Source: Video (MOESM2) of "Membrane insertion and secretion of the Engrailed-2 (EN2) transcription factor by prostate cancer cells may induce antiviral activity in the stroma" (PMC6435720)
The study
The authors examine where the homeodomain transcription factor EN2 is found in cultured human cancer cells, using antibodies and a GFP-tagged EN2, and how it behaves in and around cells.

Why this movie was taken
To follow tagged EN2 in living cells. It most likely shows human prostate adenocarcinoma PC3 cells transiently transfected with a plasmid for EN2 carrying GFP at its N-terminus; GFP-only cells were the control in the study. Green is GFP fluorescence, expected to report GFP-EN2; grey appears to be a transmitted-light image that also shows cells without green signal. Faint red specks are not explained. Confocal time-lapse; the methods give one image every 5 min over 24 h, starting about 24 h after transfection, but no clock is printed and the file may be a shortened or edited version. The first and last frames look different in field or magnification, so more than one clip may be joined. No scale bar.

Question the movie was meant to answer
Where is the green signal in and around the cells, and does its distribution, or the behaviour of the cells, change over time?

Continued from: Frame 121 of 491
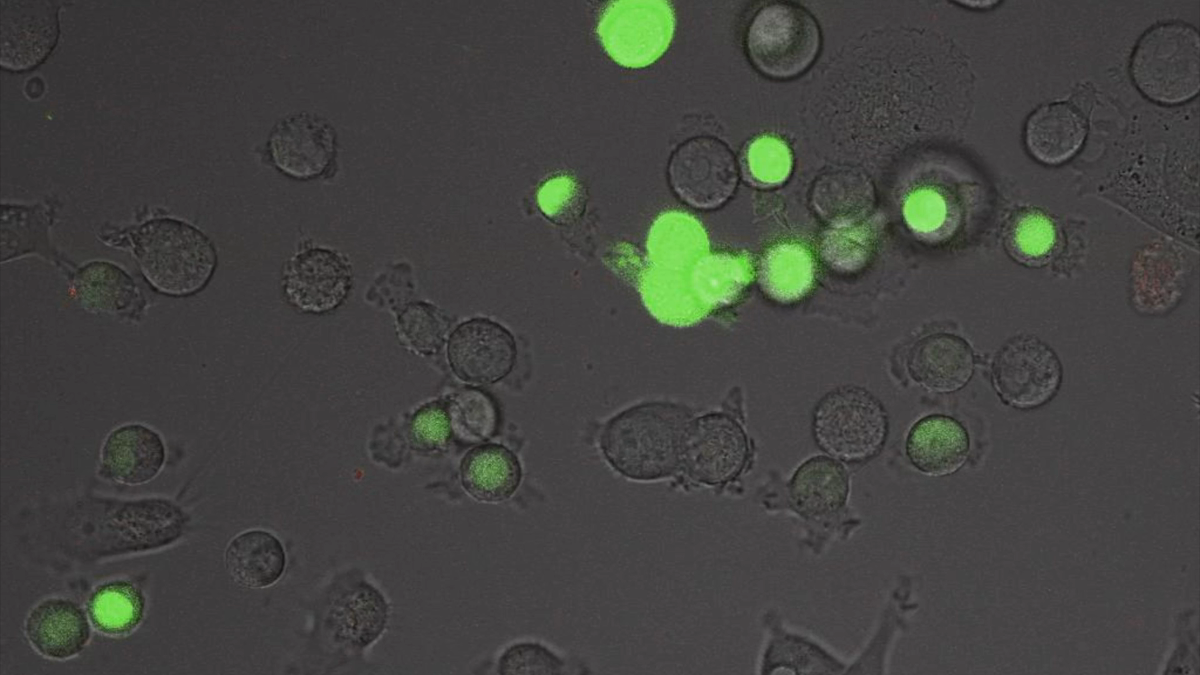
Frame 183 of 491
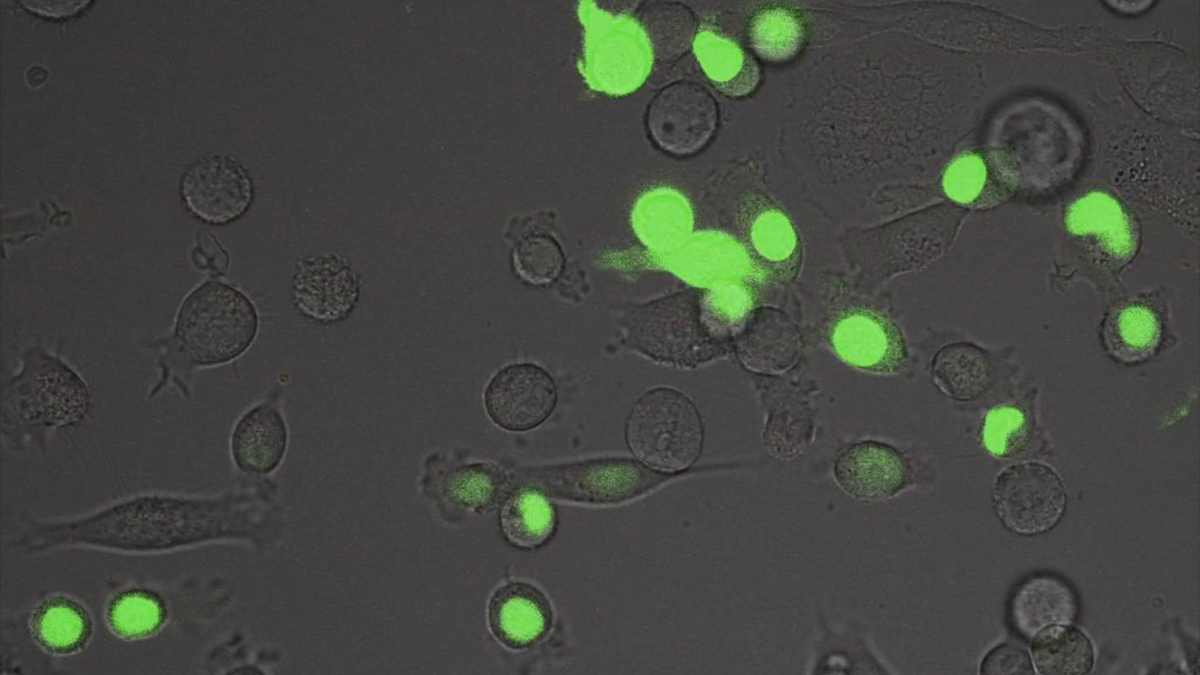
The population is attaching and becoming motile, which makes nuclear GFP-EN2 easier to see. The two soft-edged spheres beside the bright cluster settle into spread cells, each with a sharp, bright nucleus and weak cytoplasm. One began faint beside strong expressers, but its blurred outline suggests it dropped into focus rather than took up EN2. In contrast, the dimmer member of the pair below and a dim cell nearby brighten progressively, about fourfold and twofold before the display nears saturation, probably by accumulating their own GFP-EN2.

A strongly labelled spindle enters from the edge with two bright nuclei in line inside one continuous outline (frames 168–171), so it is probably binucleate. It then retracts, and the two overlap as one lobed mass.

The lower cell of the cluster spreads into a fringed spindle filled with signal; saturation hides its nuclear boundary, and very high expression may exceed nuclear retention. Unlabelled cells touching the cluster stay unlabelled.

The half-filled cell crawls past the cluster, its nucleus becoming lobed, perhaps deformed by migration forces. The largest round cell is unlabelled: the bright domain over it moves off in a cell of its own.

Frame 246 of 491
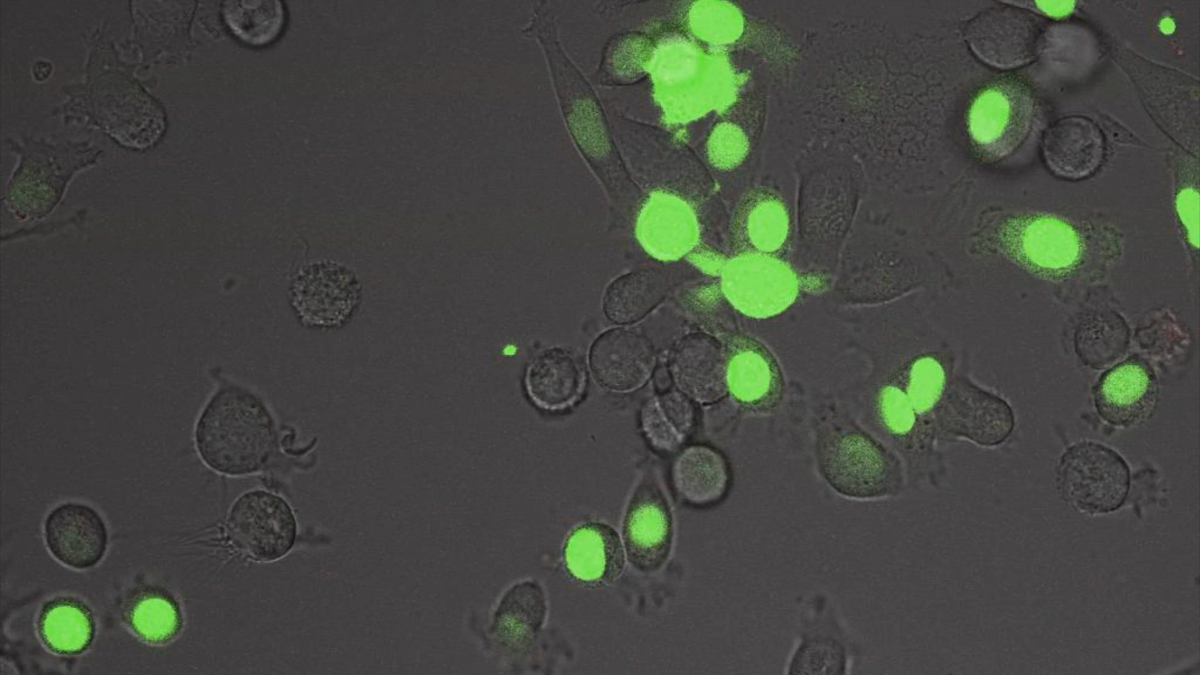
GFP-EN2 keeps its nuclear distribution while the cells, now firmly motile, crawl together, regroup and in one case divide. A large unlabelled sphere touching a faint spindle elongates and blebs, then becomes two equal, touching spheres within two image steps (186–192), the sequence expected of anaphase and cytokinesis. Division therefore proceeds in a cell without visible GFP-EN2.

The labelled cell beside the cluster crawls away, draws out into a long spindle, then retracts its tail, with weak signal filling the processes while its nucleus stays intensely bright. The saturated spindle in the cluster rounds up with two thin side processes, probably as adhesions release and cortical myosin contracts.

A sphere below the cluster dims to a pale haze, then recovers as a spread cell with a sharp nucleus. If it is one cell, this argues for focus rather than export and re-import. The lobed mass of the two-nucleus cell resolves into two joined ovals, as expected if both nuclei share it.

A dim cell leaves the upper strong expressers and elongates with a faint oval nucleus, so it is a candidate for uptake, though low expression is simpler. Unlabelled cells touching the cluster stay dark. Two small bright bodies lie free outside cells, more likely shed fragments than secreted EN2.

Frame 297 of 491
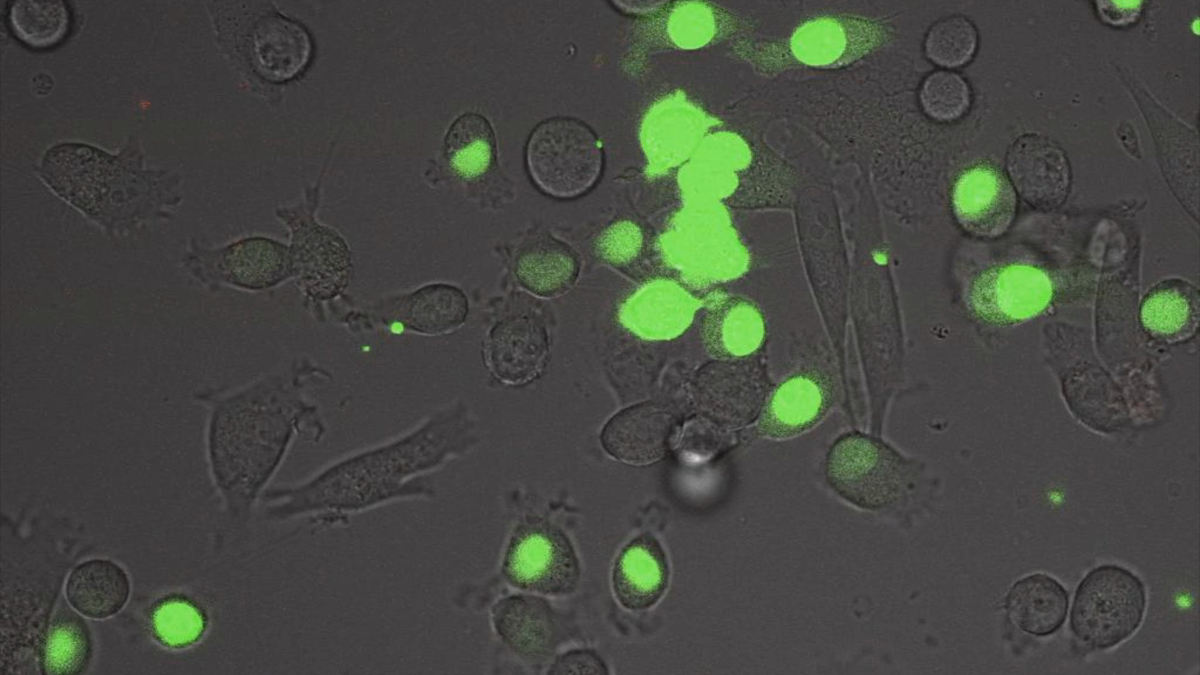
GFP-EN2 stays nuclear as cells crawl, regroup and divide. The joined ovals travel a long way up to the bright cluster, bunch into one lobed mass, then part again. They keep a common trailing cytoplasm throughout, further supporting one binucleate cell. Its nuclei ride close to the leading side, with only faint GFP-EN2 behind.

The saturated spindle stretches away from its neighbour but stays linked by a labelled strand, then is drawn back against it, fitting adhesion release and contraction.

A dim cell leaves the upper expressers, and its nucleus brightens slowly, then faster as the cell rounds up away from them. Own synthesis and a more compact nucleus explain this better than transfer. The earlier uptake candidate presses against the saturated cells, is partly hidden around 276–282, then apparently emerges as a round cell. Its nucleus looks brighter near them but falls back to about its starting level by 297, so close contact left no clear gain.

Unlabelled cells also elongate and migrate, so motility does not require GFP-EN2. One large unlabelled sphere becomes two smaller, equal spheres, probably division. Small bright fragments drift and lie against unlabelled cells, one of them stuck to a large sphere from about 255, yet those cells remain dark.

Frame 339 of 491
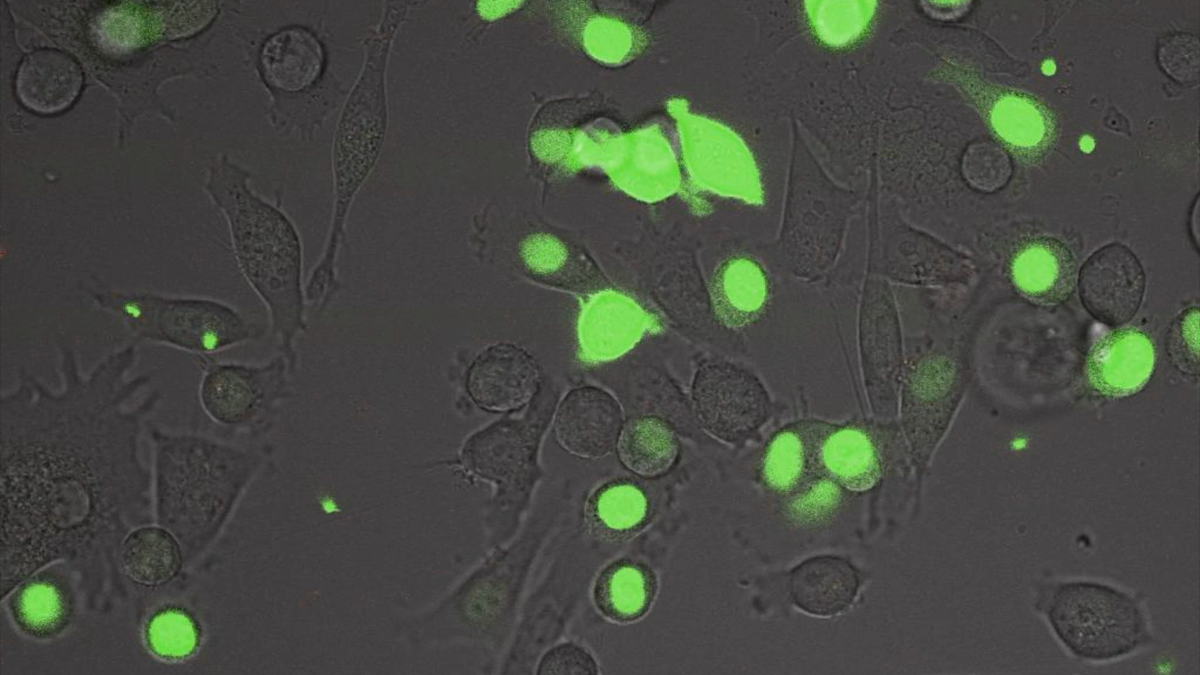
GFP-EN2 stays nuclear even when cells are linked by a labelled bridge, so contact still brings no clear transfer. The saturated cell below the main cluster rounds up while thin labelled processes reach its neighbour, merge into one tether, then disappear as the cells part. These are probably retraction fibres under contractile tension, and the neighbour keeps its bright nucleus and weak cytoplasm.

The large unlabelled sphere by the cluster carries its bright fragment until about 315 without gaining nuclear signal. By 333 two smaller spheres take its place, probably its daughters, as a saturated cell spreads over them. Beside it, the former uptake candidate's nuclear signal roughly doubles between 312 and 333 as the cell shortens; own synthesis and nuclear compaction are likelier than transfer.

The paired oval nuclei leave the cluster and travel down together beside a third nucleus. They separate widely yet share a faint cytoplasmic band for a time, which supports a binucleate cell.

A refractile, apparently floating sphere settles beside unlabelled cells and then shows an off-centre GFP-EN2 domain. Coming into focus, perhaps with its own synthesis, explains this better than uptake.

An elongating cell at the left now carries two bright specks without clear nuclear signal: stuck or engulfed fragments, not shown to release EN2.

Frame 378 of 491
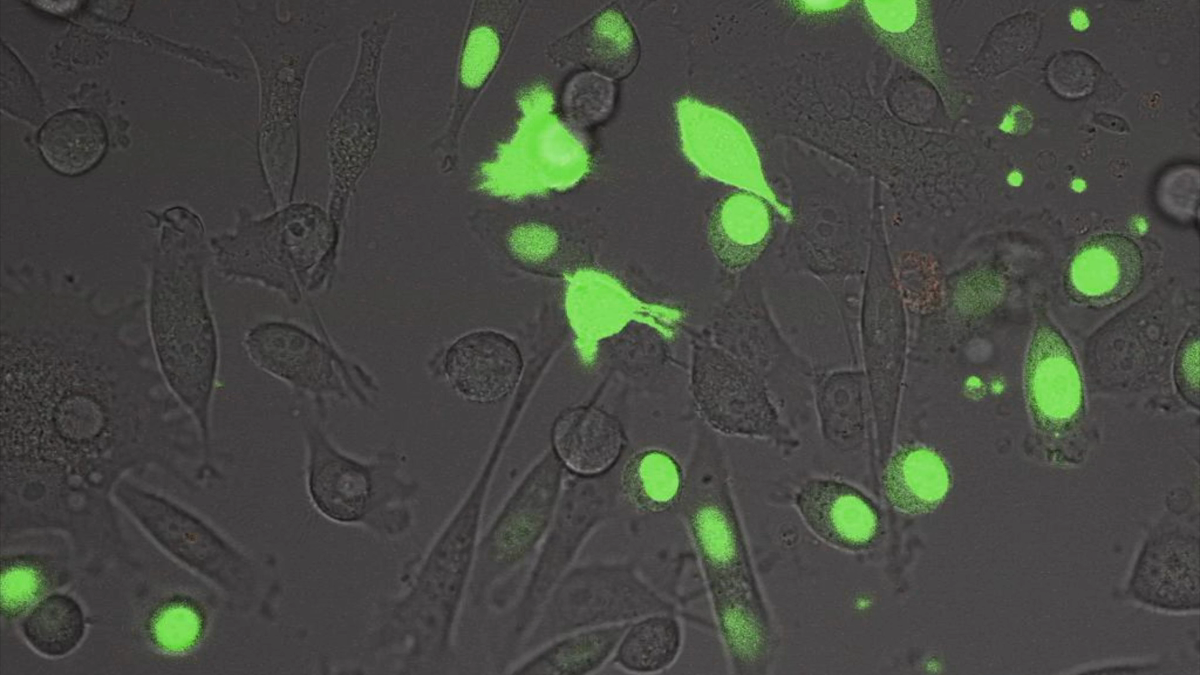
GFP-EN2 remains nuclear while cells flatten, and the paired nuclei now look more securely like those of one cell. Their cell stretches into a spindle with both nuclei in line inside a continuous outline, while the third nucleus leaves in its own cell. Two tightly apposed cells are not fully excluded.

The refractile bright sphere at the right spreads into a spindle with a sharp nucleus and weaker cytoplasm. A neighbour crawls toward its broad extension, then trails its cytoplasm behind, a complete polarity reversal without nuclear loss.

In the main cluster, a saturated cell throws out a broad, ragged fringe, probably actin-driven ruffles. An unlabelled sphere emerges from beneath it still dark, so close overlap brought no visible transfer. The left-hand cell loses its two specks without gaining nuclear signal, favouring surface attachment over uptake.

More labelled fragments gather at the right as an out-of-focus body there breaks into vesicle-like pieces. Cell death or shedding is likelier than EN2 secretion, though their source is not visible.

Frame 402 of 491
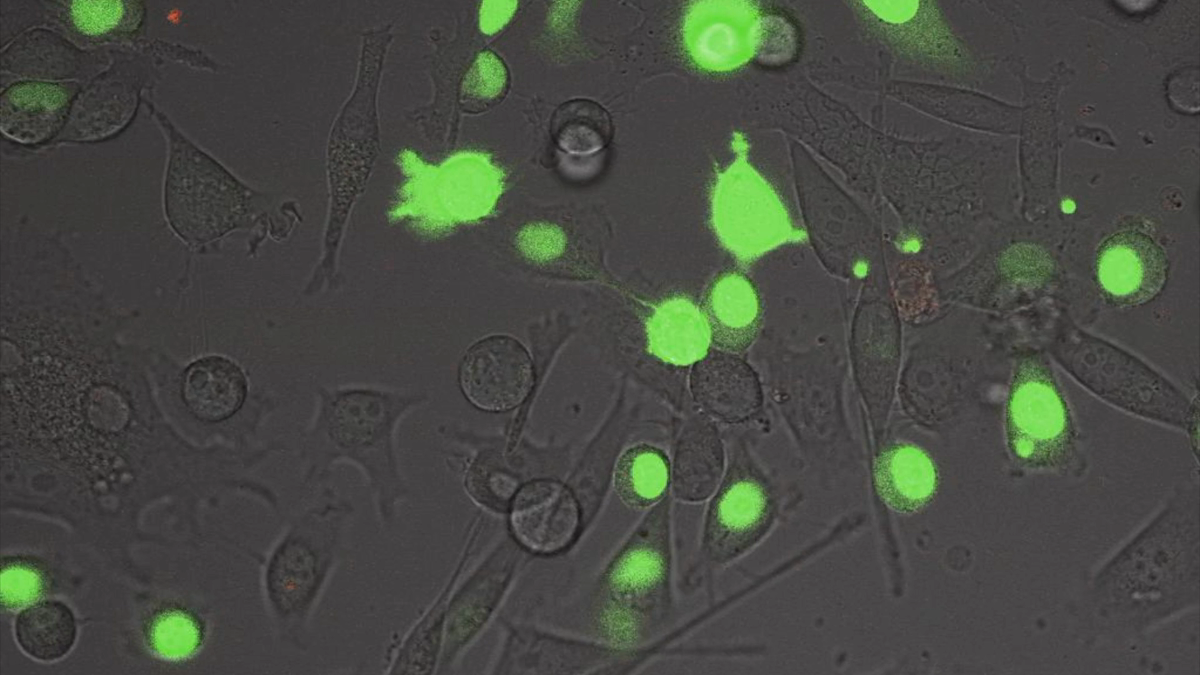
GFP-EN2 stays nuclear as contacts are exchanged, and labelled links again bring no clear transfer. The saturated cell below the main cluster retracts its forked process, briefly protrudes on another side, then rounds up. It stays joined by a labelled strand to a spread cell, whose oval nucleus brightens little if at all. An unlabelled cell rounds up against it and remains dark.

In the other saturated cell, the ragged fringe swings outward and leads the body away, supporting active protrusion. The refractile unlabelled sphere is left behind, still dark.

The paired nuclei bunch beside a round cell, then travel away together, so a shared cell remains likeliest. One becomes dim and blurred; focus or overlap is simpler than selective loss of EN2.

The right-hand vesicles collapse into dark debris, favouring cell death. A bright fragment settles on a labelled cell, where attachment and engulfment look alike; other fragments touching an unlabelled spindle bring no clear nuclear signal.

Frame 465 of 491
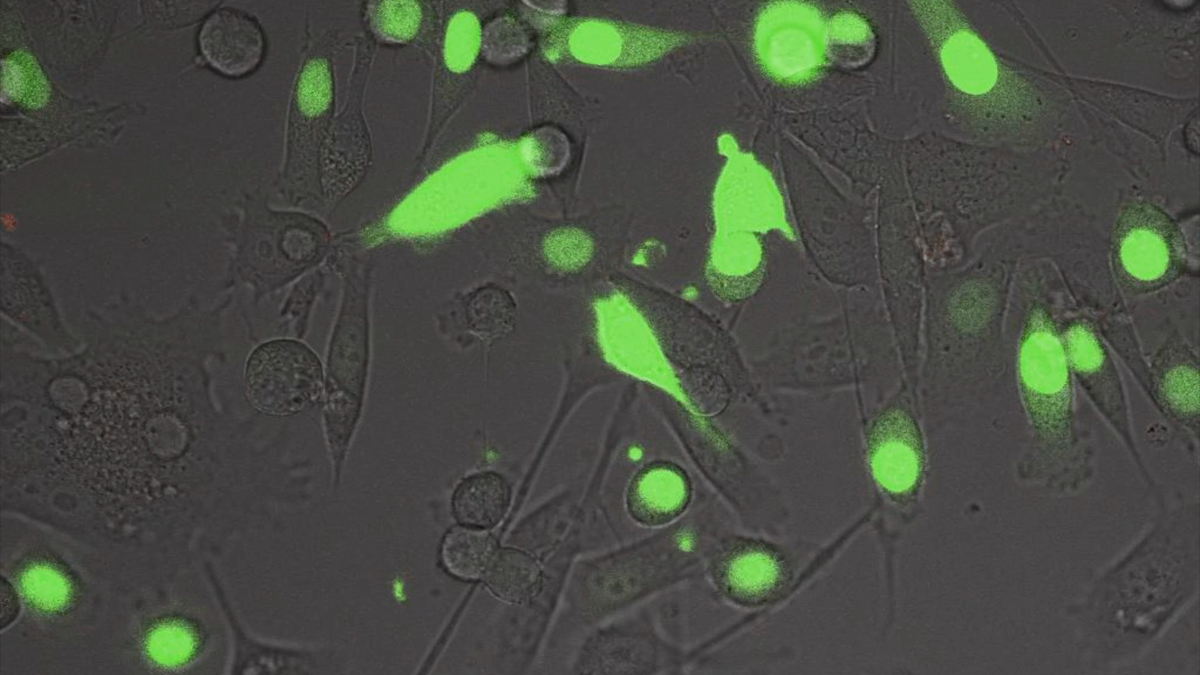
GFP-EN2 stays nuclear or, in the strongest expressers, fills the cell, and a broken link again brings no transfer. The saturated cell below the main cluster loses its strand to the spread cell, then draws out a long process over an unlabelled round cell. The spread cell's nucleus rounds without brightening. This resembles repolarisation after a retraction fibre lets go.

The ragged-fringed cell stretches into a broad spindle and overlaps the refractile sphere, which has signal only along the shared edge.

The best uptake candidate is the sphere beside the bright top cell. A faint off-centre domain in it strengthens steadily, about fourfold by 465, while the rest of the cell stays dark. Gradual filling of one compartment within one outline argues against another labelled cell sliding over it. Delayed own synthesis with nuclear import is likeliest, though uptake from the touching neighbour is not excluded.

Two large unlabelled spheres divide in turn: each becomes ragged and splits into two (about 411–417, then 420–435). The second pair then draws apart, joined by a fine thread that may be a late cytokinetic bridge or a retraction fibre.

A hollow body with a bright cap appears among scattered fragments, suggesting cell debris rather than secreted EN2. The paired nuclei, still together, leave through the lower edge by about 426.

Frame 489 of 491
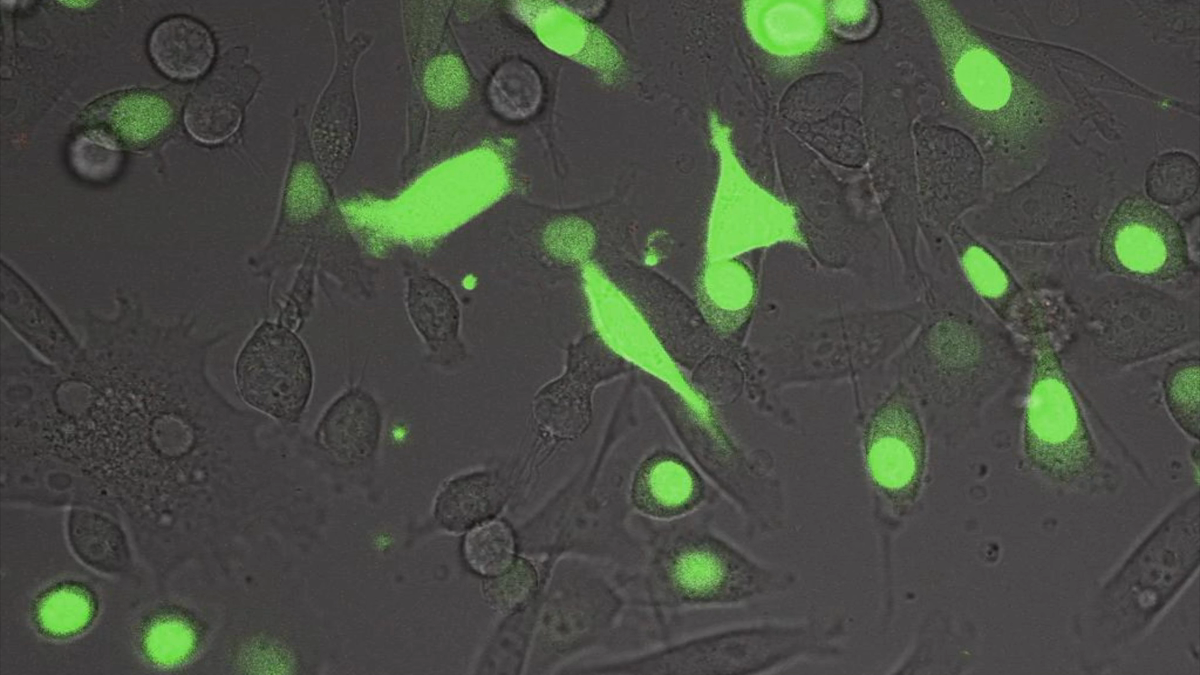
GFP-EN2 remains nuclear to the end of the sequence, even as one cell squeezes past another. The smaller cell of the right-hand pair climbs around its partner beside red-flecked debris and crawls off; its nucleus briefly blurs, then becomes narrow and sharply bright. A change of focus and mechanical deformation explain this better than export. A nearby dim oval nucleus gains no signal, so proximity again brings no visible uptake.

The refractile sphere parts from the ragged-fringed cell dark, confirming that its edge signal was overlap, while that cell fans out a fringe on the opposite side. The saturated cell below the main cluster stretches and its tip regains contact with the spread cell, whose nucleus does not brighten.

Unlabelled cells round, flatten and elongate too, and flat ones near the debris retract into compact bodies. The top sphere's domain stops brightening but stays sharply bounded inside the same outline, as expected of a nucleus; whether the cell made its GFP-EN2 or took it up is unresolved, with own synthesis simpler. Overall, remodelling, migration and division are clear, but neither sustained nuclear export nor transfer is demonstrated.

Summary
These are probably PC3 cells making GFP-EN2, which is translated in the cytoplasm and imported into nuclei, where its homeodomain can bind DNA. No clock is printed and each image is shown about three times, so times are frame numbers. Two fields are joined at frame 121 and cannot be read as one time course.

In the first field (1–120), labelled cells crawl, reverse polarity, round up and spread again, consistent with actin-driven protrusion and myosin-driven retraction. GFP-EN2 stays nuclear with a weak cytoplasmic pool. One cell brightens about tenfold at 38–56, probably from its own synthesis. One rounded cell spreads its signal evenly by 74–83, then loses most of it in one image step (86); leakage from a dying cell fits, but focus is not excluded.

In the second field (121–491), mostly rounded cells attach and spread by 183, then migrate and regroup to the end. Some brighten as they do. Labelled strands link cells and break around 297–435 without visible transfer. Unlabelled cells also spread, migrate and divide (186–192, 411–417, 420–435; probably also 282–288 and about 333), so these behaviours do not require visible GFP-EN2.

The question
Partly. GFP-EN2 is mainly nuclear, with weaker cytoplasmic signal, shown best in frames 1, 89, 339 and 489. Another tagged EN2 was also nuclear in PC3 cells, whereas their endogenous EN2 stained in the cytoplasm (PMC7296936), so the tagged protein may not report where the native one sits. The strongest expressers look filled, but saturation hides their nuclear boundaries. Some signal lies outside cells, as bright fragments (26–35, 339, 489), more likely debris than secreted EN2.

Cell shape and position change greatly, but the nuclear pattern persists; individual cells brighten or blur without demonstrated sustained export. Transfer is not shown: the touched granular cell stays dark (1, 89). A sphere beside the bright top cell gains a nuclear-looking domain gradually (402–465), probably by own synthesis, though uptake is not excluded. Without a GFP-only comparison, nuclear marker or focal series, the movie cannot exclude low-level secretion or uptake, or assign any behaviour to EN2.

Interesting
1. Compartmentation seems to depend on expression level. Moderate expressers have sharp nuclei; the brightest fill their cytoplasm (339, 489). Import or nuclear retention may saturate. Moderate confidence, because glare contributes. Test with inducible GFP-EN2, a nuclear marker, unsaturated z-stacks and a homeodomain mutant.

2. Labelled fragments drift and touch unlabelled cells without giving them nuclear signal; one stays on a large sphere (255–315) and two specks on one cell (339) are later lost. They could be debris from dying or retracting cells, and a source of apparent "extracellular EN2". Moderate confidence that they are fragments, low for their origin. Test with membrane, death and lysosome markers, and by applying purified fragments to unlabelled cells.

3. Some cells are probably multinucleate. Two GFP-EN2-labelled nuclei share one outline at 168–171 and 369–378 and travel together until they leave the field near 426; the large, flat unlabelled cell at the left has two nucleus-like discs by 489. Failed cytokinesis or fusion could produce this; polyploid cells can be induced from PC3 cells (PMC11527255). Moderate confidence for the labelled cell, low for the flat one, where vacuoles are an alternative. Test with DNA and membrane dyes, lineage tracking and two-colour co-culture.

